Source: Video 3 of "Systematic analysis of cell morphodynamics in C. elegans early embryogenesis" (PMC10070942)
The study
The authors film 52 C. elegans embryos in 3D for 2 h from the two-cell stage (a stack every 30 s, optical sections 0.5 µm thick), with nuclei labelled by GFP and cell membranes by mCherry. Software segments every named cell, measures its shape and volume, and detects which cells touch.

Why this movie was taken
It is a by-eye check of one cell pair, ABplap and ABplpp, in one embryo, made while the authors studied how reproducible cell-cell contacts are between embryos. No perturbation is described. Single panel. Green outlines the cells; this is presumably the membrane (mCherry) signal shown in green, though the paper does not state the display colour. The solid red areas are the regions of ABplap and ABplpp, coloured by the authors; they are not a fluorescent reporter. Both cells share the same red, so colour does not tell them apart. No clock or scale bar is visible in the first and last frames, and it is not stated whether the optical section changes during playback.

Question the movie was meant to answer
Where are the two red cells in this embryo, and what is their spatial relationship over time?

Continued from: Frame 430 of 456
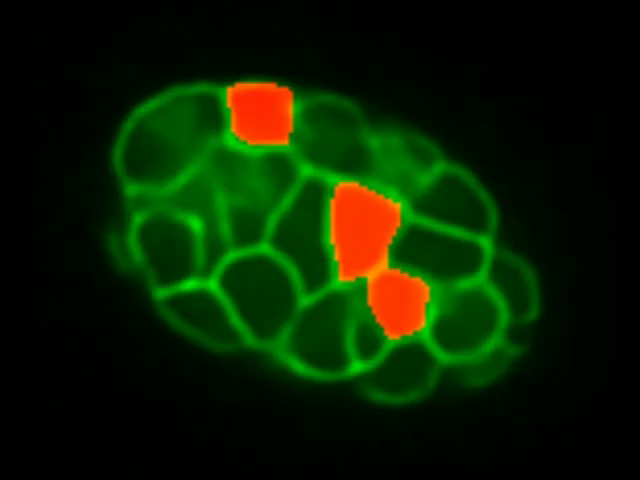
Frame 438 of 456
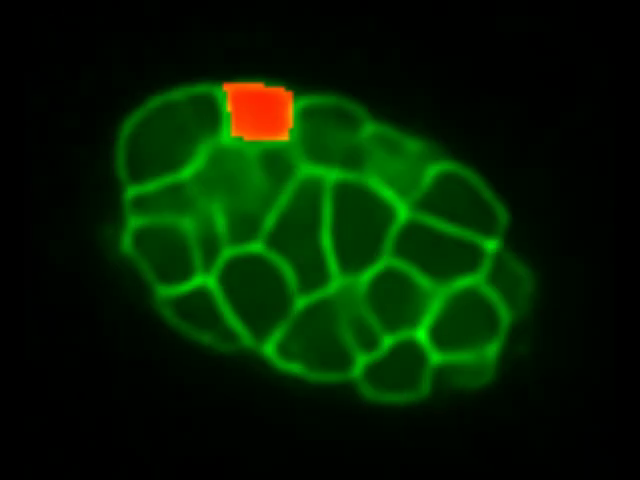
The interior cousin has completed its partition in this section: where the narrow neck was, a continuous oblique membrane now separates an angular upper daughter from a rounder lower one. This confirms the cytokinesis that the authors' marking had obscured, although a midbody bridge could persist at another depth. The marking stops at this same step, probably because the named cell has been replaced by its daughters. It lasted 53 successive images, about 26 min if each is one 30 s stack. That is a whole cell cycle for this generation, so the marking probably also began at the cell's birth.

The outer cousin remains marked and undivided, so it outlasts its partner despite their shared generation. In the authors' companion movie of one embryo, ABplap divides after 56 stacks and ABplpp after 62, so the shorter-lived interior cousin is more likely ABplap and the outer one ABplpp. This is an inference from timing, not from position.

Unmarked cells still lie between the outer cousin and the new daughters, so the cousins never visibly touched in this section during their shared lifetime. Around the daughters, the round far-side cell becomes more angular, consistent with falling cortical tension after division, and the neighbour below gains sharper borders, perhaps partly through a depth shift.

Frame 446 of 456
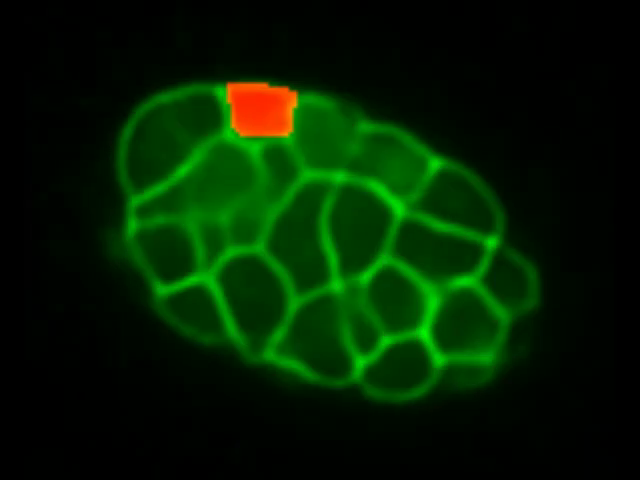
The tissue mostly settles after its division wave. The interior cousin's upper daughter bows its once nearly straight border into the adjoining lower daughter of the first division, becoming rounder on that side. It probably has higher cortical tension or pressure than this neighbour, which yields.

The unmarked cell that lay between the cousins now looks more convincingly divided. The hazy region beside its smaller oval gains a clear outer membrane and becomes a bounded profile, while the oval itself turns hazy and loses part of its outline. Probably these are two daughters lying at different depths. Beneath the outer cousin, haze likewise resolves into a domed cell beside a narrow one, and a small marginal profile at the far end sharpens. With so many borders changing together, a slight embryo or section shift probably contributes, so the newly sharp membranes need not be new cleavages.

The outer cousin stays undivided and keeps its free surface. Unmarked cells still separate it from its former partner's daughters.

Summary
Adhesive, tension-bearing cells share contacts in the confined embryo, while dividing cells round up and deform softer neighbours. The image changes every eighth frame, giving 57 images, or about 28 min if each is one 30 s stack; no clock is shown. From frame 14, both marked cousins are visible: one at the margin, one enclosed in this plane. Two unmarked cells share a short border between them, which fluctuates without collapsing. From about frame 142, the cell beneath the outer cousin rounds, bending the interior cousin into a crescent. That cell cleaves at 254–278, and its large neighbour follows by 310. They furrow roughly 8–9 min before the interior cousin, too early for its AB generation, so they are probably from another lineage such as MS or C. As the first division's daughters relax, the interior cousin widens again, and one daughter gains a new contact near 334. A wave of divisions starts around 374. The interior cousin elongates by 390–398, has a two-sided cleft by 406 and shows separate daughters by 438, when its marking ends. The outer cousin remains undivided at 446. Actomyosin tension probably drives the rounding and furrowing, but neither myosin nor nuclei are visible.

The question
In the displayed section, one cousin lies at the embryo margin and the other is enclosed by neighbours, separated from it by unmarked cells throughout. The enclosed one probably still reaches the surface at another depth, because the 26-cell embryo is essentially one layer of surface cells (PMC3583717). Frames 14, 142, 278 and 382 show the separation despite strong deformation. The gap narrows by about a fifth to a quarter at 398–406, then reopens by 414. The authors' caption also says the cells do not contact; this single section agrees but cannot exclude contact at another depth. Identity is not marked. In the authors' companion movie of one embryo, ABplap's cycle is shorter than ABplpp's (56 against 62 stacks). The interior cousin lasts 53 images and the outer at least 57, so the interior one is probably ABplap.

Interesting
First, the interior cousin divides while the outer remains undivided (398–446). The order is clear here and fits the cycle lengths in the companion movie; whether lineage or volume sets it is unknown. Test it by timing both named divisions from the nuclear GFP, with cell volumes, across the 52 embryos.

Second, several furrows cut from one flank (262, 278, 374–382, 390–398), whereas the cousin and the large cell below show two-sided clefts (406–414). One-sided ring closure is known from the zygote (PMC12013513), and neighbour contacts might bias it. Confidence is moderate, since a single section can mimic asymmetry. Test it with 3D myosin imaging and isolated or recombined blastomeres.

Third, neighbour rounding turns the interior cousin into a crescent, which recovers after cytokinesis (142–310), and local contacts rearrange (334). Division may transiently remodel signalling contacts. The deformation is clear; signalling is speculative. Test it by laser-cutting junctions, delaying the neighbour's mitosis, and measuring 3D contact areas with a Notch reporter.

